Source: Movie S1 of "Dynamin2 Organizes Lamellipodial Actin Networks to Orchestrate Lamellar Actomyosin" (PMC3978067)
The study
The authors use live imaging of cultured human osteosarcoma cells (U2-OS) to ask whether the large GTPase dynamin2 has a role in the organisation and dynamics of actin and actomyosin networks near the cell edge. Dynamin2 is depleted with siRNA and compared with a non-targeting control siRNA.

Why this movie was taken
It compares myosin II and actin structures near the edge of living cells with and without dynamin2 depletion. Left column: control siRNA (si-control). Right column: dynamin2 siRNA (si-dyn2). Top row: merge; middle row: GFP-MLC2 alone (green in the merge), myosin light chain 2, a marker for non-muscle myosin II; bottom row: mCherry-α-actinin alone (red in the merge; labelled mCh-actinin), used as a marker for actin filaments. Both are transiently expressed. Cells were plated on fibronectin-coated glass. Spinning-disc confocal, single focal plane, one image every 10 s; playback 90X real time. The file has 121 frames. No clock or scale bar is visible in the frames supplied.

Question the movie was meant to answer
How do the myosin II and α-actinin signals near the cell edge appear, arrange and move over time, and do they differ between control and dynamin2-depleted cells?

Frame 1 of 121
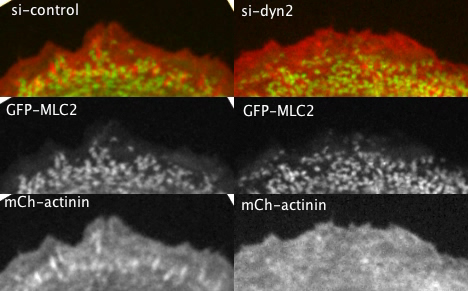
At the margin of a spreading U2-OS cell, actin polymerises against the membrane in the lamellipodium and flows rearward into the lamella. There, non-muscle myosin II normally assembles into bipolar filaments that pull on actin and help gather it into arcs and bundles, while α-actinin crosslinks the filaments and is enriched in bundles and near adhesions. Dynamin2, best known for membrane scission, also associates with actin, and the movie tests whether losing it changes this network.

Both cells already have assembled myosin II: MLC2 is concentrated in discrete puncta, probably single bipolar filaments or small clusters, behind a myosin-poor margin with only scattered puncta. The control cell has organised its actin behind that margin, where α-actinin marks short, thick streaks pointing roughly toward the edge, within a brighter band that follows the edge. Some MLC2 puncta form short rows alongside these streaks, as expected if myosin is loading onto bundles. In the dynamin2-depleted cell, MLC2 puncta are abundant but spread as a field without obvious rows, and α-actinin is nearly uniform and mottled, with no clear streaks. Myosin filaments therefore form without normal dynamin2 levels; what seems to be missing is their bundled actin partner. This is one cell per condition, with transient expression, and flow cannot be judged yet.

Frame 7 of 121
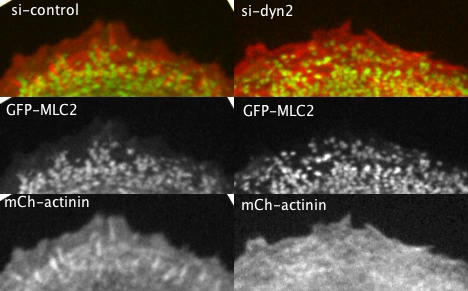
In this minute the dynamin2-depleted cell pulls its whole myosin network rearward while it assembles new myosin close to its edge. MLC2 puncta behind the margin move inward by about one punctum width, roughly five times as far as in the control, and α-actinin texture moves with them, as expected of retrograde flow of one actomyosin network. Faint puncta near the margin brighten as the older ones leave, consistent with new filaments growing or stacking. A short row parallel to the edge brightens and fuses into an elongated cluster by about 40 s, then compacts into clumps, probably as its filaments pull together, and a myosin-poor gap opens around it. The edge draws back on one flank, leaving pointed projections. Contraction could explain this retraction, though weaker protrusion or adhesion would look similar.

In the control, α-actinin streaks stay in place and MLC2 puncta creep inward only slightly, suggesting that the network is held by anchored bundles. The edge advances into the notch beside the central protrusion, and inside that protrusion a second, outer streak becomes clear.

The depleted cell can thus align myosin briefly, and its α-actinin becomes faintly fibrous, but no comparable streaks form.

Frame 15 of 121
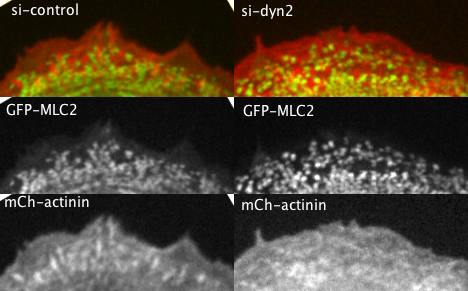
Both cells are remodelling their edges, but only the control does so around discrete, fixed α-actinin streaks. Its margin spreads smoothly on one shoulder, probably by actin polymerisation. On the other, a bulge sharpens into a point while the edge beside it draws back into a concave arc. Such arcs typically form when a contractile edge hangs between adhesive anchors, though no adhesion marker is shown. The outer streak in the central protrusion grows clearer, with MLC2 puncta close to the bases of both central streaks, consistent with bundles growing into newly occupied territory.

The dynamin2-depleted cell keeps its myosin network flowing rearward, still about four times faster than the control's. Its elongated myosin cluster loosens and dims into puncta as it goes, so the earlier compaction was transient. The myosin-poor gap that opened between the peripheral puncta and the denser inner zone is carried inward with the flow, while new puncta keep a peripheral band in place outside it. Movement of the network therefore shapes this gap, with too little local assembly to fill it. The indented flank refills into a broad, smooth lobe, and a withdrawing region on the opposite flank leaves a thin spike. α-actinin remains mottled, so myosin rearranges without comparable streaks forming.

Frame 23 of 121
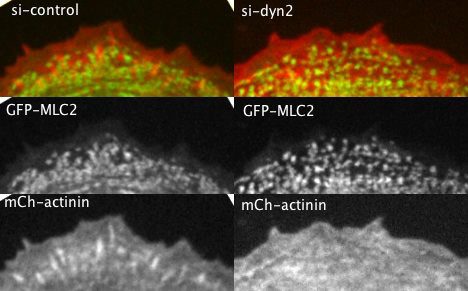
The control cell strengthens its radial bundles: the α-actinin streaks along the margin become sharper, and the outer central one extends as a thin line toward the edge. This fits continued actin assembly and crosslinking on anchored bundles. Between them and the cell interior, MLC2 puncta stay crowded, with faint curved rows parallel to the edge that may be contractile arcs. The concave arc beside the pointed bulge fills in, while the opposite shoulder draws back and leaves a small spike.

The dynamin2-depleted cell moves its protrusions sideways while its myosin moves inward. The thin spike on the withdrawn flank and a second peak near the apex both travel along the edge in the same direction, leaving shallow concavities between them, and the far flank spreads outward. Travelling protrusions occur in other cells too (PMC3914813), so this need not reflect dynamin2 loss. New MLC2 puncta appear and brighten beneath one peak, so myosin filaments probably assemble there rather than arriving from inside; they then join a rearward flow about three times faster than the control's. Farther back, puncta form short rows roughly parallel to the edge, and the older myosin-poor gap keeps moving inward. α-actinin shows only faint fibres along the edge, suggesting that some arc-like actin forms while thick radial bundles remain absent.

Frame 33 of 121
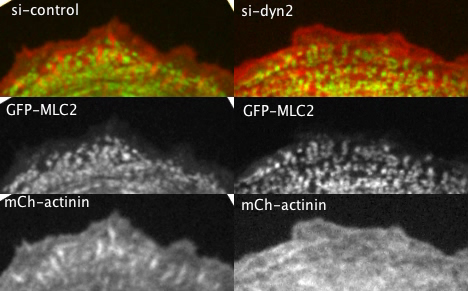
The dynamin2-depleted cell protrudes at its front and withdraws its flanks, and myosin organises differently in the two places. Its central margin fills in between the old peaks, which are still travelling along the edge, and becomes a broad, flat-topped lobe, probably by branched actin polymerisation; myosin has not yet populated it. On the flank left behind, MLC2 puncta line up into a row parallel to the edge, and α-actinin shows faint fibres there, as expected if myosin is tightening an actin arc. Under the lobe, puncta become short bars pointing toward the edge, possibly stacked filaments. Rearward flow continues at about three times the control's rate, slower than in the first minutes. So depletion does not abolish myosin alignment, but still no thick α-actinin streaks appear.

The control cell keeps its radial bundles while its edge changes shape around them. Its central protrusion narrows to a point in line with the outer central α-actinin streak, which has brightened. The neighbouring bulge rounds into a lobe. Behind, curved MLC2 rows become clearer, supporting the earlier reading of arcs.

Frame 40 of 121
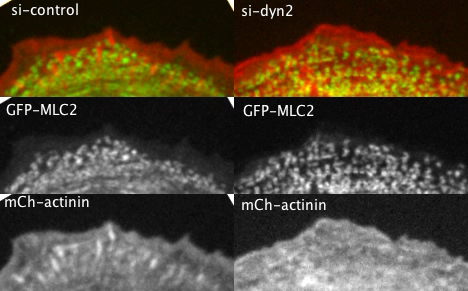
The dynamin2-depleted cell takes apart one myosin array while building another, so its actomyosin keeps reorganising without settling into stable bundles. On the flank that had been left behind, the MLC2 row loosens into separate puncta over about a minute, and the faint α-actinin fibres there blur, as expected if a contractile arc has relaxed or turned over. The edge over that flank moves forward only slightly. The step beside the lobe disappears mainly because the lobe itself shifts along the edge, its trailing side withdrawing as its peak moves toward the apex. Beneath the lobe, the bars pointing toward the edge become less distinct, while a thin MLC2 bar forms parallel to the edge and persists, probably filaments aligning along a new arc. Ahead of the lobe, the edge draws back into a notch. The network still flows inward, at about two to three times the control's rate.

The control cell spreads one shoulder into a broad, myosin-poor sheet while the central point shortens. The outer central α-actinin streak stays and now reaches almost to the tip, suggesting that the edge withdrew to an anchored bundle. The neighbouring lobe narrows to a spike, and the other streaks largely persist.

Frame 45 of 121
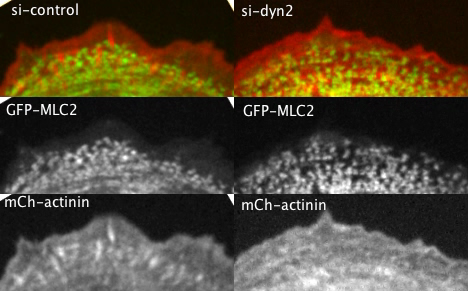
Both cells push out new margin, but the control advances past bundles that stay in place. Its central point broadens into a rounded lobe within about 30 s, and the edge moves beyond the tip of the outer central α-actinin streak, which barely shifts. This supports anchoring of the bundle and shows that the edge can advance independently of it, probably by lamellipodial actin polymerisation. The neighbouring spike is absorbed into another broad lobe, while the opposite shoulder draws back. MLC2 puncta do not enter either new lobe, so protrusion runs ahead of myosin filament assembly.

The dynamin2-depleted cell widens its myosin-poor margin along one flank and then extends a sharp spike from the lobe's apex, with no thick α-actinin streak behind it. Farther back, α-actinin shows clearer fibres curving parallel to the edge, suggesting arc-like actin. Rearward flow has slowed to about a third of its rate in the first minute, yet it still exceeds the control's. The parallel MLC2 bar persists for most of the interval, then becomes less distinct, so alignment still occurs without the control's radial bundles.

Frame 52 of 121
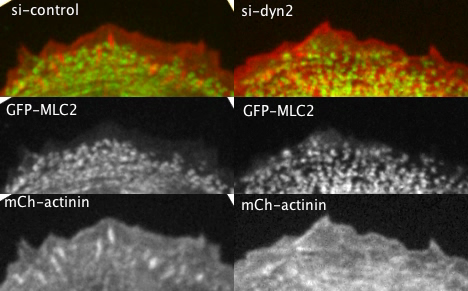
The dynamin2-depleted cell contracts parts of its edge again. Its apical spike is absorbed into a blunter peak as the margin on both sides draws back: one flank turns concave, and the far flank leaves a sharp spike. Where the near flank hollows, a few MLC2 puncta brighten into a cluster, and α-actinin gathers into a thin fibre slanting along the flank, with another fibre behind it. This fits myosin tightening arc-like actin, though the order is too close to show that contraction drives the retreat. The peak holds only diffuse MLC2, probably mostly unassembled myosin or thicker cytoplasm. Actin can thus bundle in this cell, but along the edge rather than as short radial streaks.

The control cell fills the notch between its two lobes, again without displacing its streaks, several of which sharpen on that side. MLC2 puncta now appear within the side lobe, which lacked them about a minute ago, so myosin filaments probably assemble there after protrusion, close to existing bundles.

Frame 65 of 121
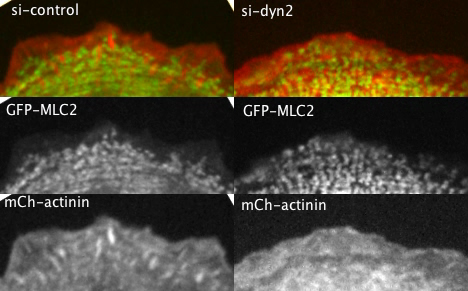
The dynamin2-depleted cell populates its blunt peak with assembled myosin as the peak flattens. Much of the diffuse MLC2 there gives way to discrete puncta within about a minute, consistent with an unassembled pool, although the edge also settles back toward existing filaments and some diffuse signal remains at the apex. The peak also drifts sideways along the edge. The spike on the far flank is lost, and both flanks smooth into one broad dome. The slanting α-actinin fibre fades, so that bundle was transient. Deeper in, MLC2 puncta form short columns pointing toward the edge without matching α-actinin streaks. These columns lie along the direction in which the network is flowing inward, about three times faster than in the control, so they may be drawn out by flow rather than held on a thick bundle.

The control cell keeps its bundle instead. Its long central α-actinin streak stays in place and brightens modestly, while new MLC2 puncta appear beside it toward the tip, consistent with myosin filaments assembling along anchored actin. One shoulder and the far flank spread into smooth, myosin-poor sheets, probably by lamellipodial polymerisation. Behind them, MLC2 rows curving parallel to the edge grow more continuous, as expected of maturing arcs.

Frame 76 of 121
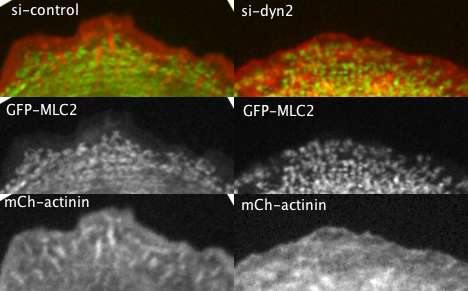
The control cell extends its actin network past an anchored bundle. Its central margin pushes out through the interval, fastest late on, into a blunt lobe, while the long α-actinin streak stays nearly in place. The streak loses its earlier peak brightness, so that brightening was partly transient, but its outer end lengthens and appears to fork toward the new edge. Fainter curved α-actinin fibres meet it from the sides, as expected where radial bundles join arcs (PMC3718327). The lobe holds mainly diffuse MLC2, so protrusion again outruns myosin filament assembly. One shoulder draws back toward myosin puncta that only creep, suggesting loss of the lamellipodial sheet rather than collapse of the contractile network.

The dynamin2-depleted cell keeps a smooth dome with one flank receding, while its myosin network speeds up again, flowing inward about four times faster than the control's. Diffuse MLC2 at its apex disappears early, leaving discrete puncta behind a clearer myosin-poor rim. The radial columns move rearward and loosen into a patchy lattice, and α-actinin forms only faint, slanting or edge-parallel fibres. Because the margin does not retreat at the rate of the flow, myosin must keep assembling near it. Myosin is thus plentiful and assembled, but its order is short-lived without visible radial bundles.

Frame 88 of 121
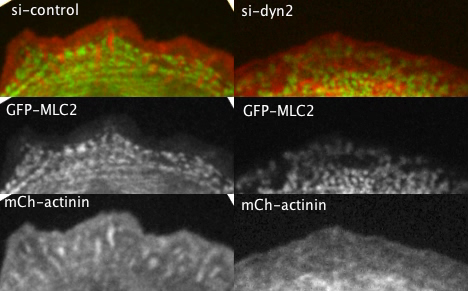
The dynamin2-depleted cell splits its myosin field into two zones. From the first 10–40 s, MLC2 thins out behind the peripheral band, and the opening widens into a long myosin-poor gap parallel to the edge, while a second gap opens on one flank. The outer puncta keep their distance from the margin while the inner front moves steadily inward with the rearward flow, which is fast in this interval, about 0.6 punctum widths per minute. The gap therefore looks like a break in supply: older network is carried away faster than new myosin filaments fill the space behind it, though local disassembly may add to it. The earlier gap, in the first minutes, behaved alike. No α-actinin bundle visibly bridges it. The abrupt final dimming affects both markers and is probably focus drift, but the gap was already there.

The control cell keeps its contractile network connected as its margin cycles. Its central lobe sharpens into a brief spike, then broadens, and a notched flank fills into another lobe. The long α-actinin streak rebrightens, then dims without moving far, so its apparent fork was short-lived. Behind it, curved MLC2 rows become more continuous while creeping inward only slowly, further supporting stable arcs.

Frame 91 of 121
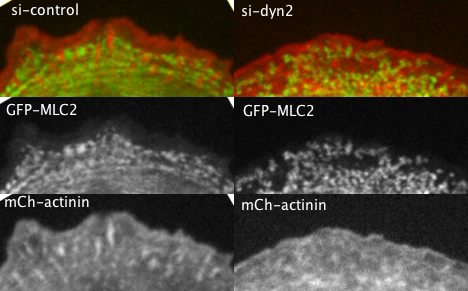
The dynamin2-depleted cell keeps its two-zone myosin network through these 30 s. As focus returns, the peripheral MLC2 band resolves into puncta and short chains bordering the gap, with connections to the inner field at its ends. The gap keeps nearly the same size, so it is a real local lack of assembled myosin. Its place hardly changes either, but at the network's usual rate it would move by less than half a punctum width in this time, so the flow need not have paused. The general sharpening and the crisper α-actinin rim come mostly from focus, so they cannot be read as new assembly. The margin does flatten at its apex and push out a small bump beside it, probably by local actin polymerisation. No thick α-actinin bundles appear even in this sharper view, so focus alone does not explain their absence.

The control cell reshapes its edge faster than its contractile network. The notch beside the central lobe fills first, then the neighbouring lobe draws back and leaves a small spike, while the opposite lobe rounds outward. The long α-actinin streak stays put and the curved MLC2 rows barely move, again consistent with anchorage.

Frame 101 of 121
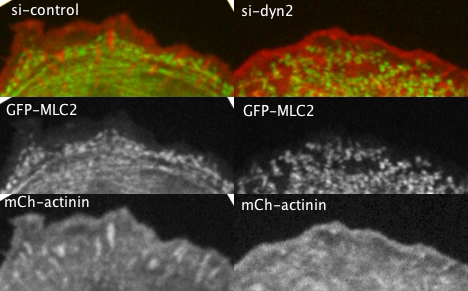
The dynamin2-depleted cell carries its myosin-poor gap inward while pushing its margin forward. Both borders of the gap move away from the edge by about one punctum width, and the peripheral band follows at about half that distance, as expected if the whole network is flowing rearward, here about four times faster than in the control. At one end, MLC2 puncta that started near the periphery move in, brighten and cluster, joining the band to the inner field. Inward movement and local assembly therefore both contribute, and the two-zone arrangement is a stage in the flow. The peripheral chains loosen into a more even scatter. Meanwhile the apex advances into a peak with a shoulder beside it, probably by actin polymerisation, and leaves a wider rim without assembled myosin. α-actinin stays mottled, without radial streaks.

The control cell fills a deep notch with a myosin-poor sheet, while its central lobe sharpens into a point and the adjacent flank hollows. The long α-actinin streak hardly moves. A bright MLC2 cluster behind the filled notch disperses, but curved rows nearby become longer and more continuous, so individual clusters turn over while the arcs persist.

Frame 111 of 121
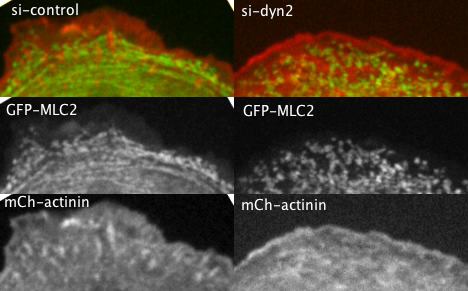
The control cell builds a new α-actinin-rich structure in its recently extended sheet, within reach of an anchored bundle. A faint patch in the filled notch brightens over about 50–80 s and lengthens roughly parallel to the edge toward the long streak as the margin advances beyond it. In other U2-OS work, transverse arcs arise from short actin bundles made at the lamellipodium (PMC3718327). However, MLC2 there is raised only diffusely, without clear puncta, so a ruffle thickening the sheet is at least as likely. The central point narrows to a spike, which is absorbed as the adjacent flank spreads into a broad, myosin-poor lobe. The long streak stays put but dims late, while MLC2 rows on that flank become more continuous.

The dynamin2-depleted cell breaks up its long myosin-poor gap by flow and infilling together. The outer border moves inward faster than the inner front, because puncta from the peripheral band are swept in behind it while the network ahead slows. MLC2 puncta now occupy much of the gap, leaving smaller holes that lie farther from the edge. Its peak and shoulder flatten into a smooth dome. α-actinin marks the rim and faint mottling, still without radial streaks, so refilling with myosin does not restore ordered bundles.

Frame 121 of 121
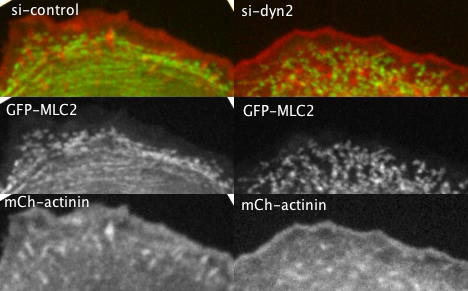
The control cell dismantles its new α-actinin patch rather than turning it into an arc. The margin draws back to the patch within about 20–30 s; the patch breaks up, lies along the concave edge, then fades as the edge refills. No row of MLC2 puncta forms on it, which favours a transient ruffle or edge thickening. The long α-actinin streak becomes a shorter, brighter body over about 50 s as its inner part fades and its outer end stays in place. This is probably loss of the inner bundle around a persistent, adhesion-like anchor, so the anchored site outlasts the bundle's length. Behind it, curved MLC2 rows persist and are now almost stationary, and puncta behind the refilled notch gather into denser rows.

The dynamin2-depleted cell still flows rearward, by about half a punctum width per minute, and reshapes its dome through a transient shoulder into a low peak with hollow flanks. MLC2 puncta form short chains around small holes, without continuous arcs, and keep a constant distance behind a nearly stationary edge because new ones replace those that leave. α-actinin shows a few faint spots but no radial streaks. In this pair of cells, myosin assembles either way, but lasting order appears only in the control.

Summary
At the edge of a spreading cell, actin polymerisation pushes the margin outward, while behind it myosin II filaments pull on crosslinked actin, and the network flows rearward. Anchored radial bundles and edge-parallel arcs normally give it order.

The control cell has α-actinin streaks from the start, and the long central one appears within the first minute. Over 20 min the margin cycles but advances overall, and the MLC2 front advances with it. The streaks stay in place within a few pixels, and the long one shortens into a bright body at the end. MLC2 puncta creep inward past them and join curved rows, faint at about 4–5 min and nearly continuous by 15–20 min, as expected of maturing arcs.

The dynamin2-depleted cell assembles abundant myosin II, but its network streams inward throughout. Puncta move about 0.5 punctum widths per minute, three to four times faster than in the control, and nearly twice that in the first minute. Its edge and MLC2 front hardly advance, so assembly near the edge balances the flow. Rows, thin fibres and myosin-poor gaps form near the edge, are carried rearward and dissolve within minutes.

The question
The movie answers it for this pair of cells. In the control, short radial α-actinin streaks persist and MLC2 aligns in curved rows (frames 1, 33, 91, 121). In the depleted cell, α-actinin is mostly mottled with transient fibres (33, 52), and MLC2 forms a changing lattice of puncta, short chains and holes (91, 121). The clearest difference is motion: faster rearward flow of MLC2 and α-actinin after depletion. Rates here assume equal magnification in the two panels. In the paper's other movies, α-actinin also flows faster in depleted cells, past stationary paxillin adhesions in one, but the MLC2 pair shows no clear difference in flow. Depleted cells there do have α-actinin bundles, so their absence here is not general. One cell per condition and no rescue in this movie leave causation open.

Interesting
1. In the depleted cell, myosin-poor gaps open behind the peripheral band and travel inward (frames 8–40 and 76–115). The movement is clear; whether a pause in filament assembly or local disassembly opens them is uncertain. Photoconvertible MLC2 would separate these, and siRNA-resistant dynamin2 would test specificity.

2. Protrusions travel sideways along the depleted cell's edge for minutes, two of them in the same direction (frames 13–65). Confidence in the movement is high. Travelling protrusions occur in other cells (PMC3914813), so a link to dynamin2 needs many cells.

3. The control's streaks stay still while its edge moves and its MLC2 creeps past them, so bundles seem anchored and loosely coupled to protrusion. In other U2-OS cells such radial fibres attach to adhesions at the front and link to arcs (PMC3718327, PMC4714978). Weak coupling to such anchors could let the depleted network flow faster, but this is a guess; paxillin co-imaging with flow and traction maps would test it.

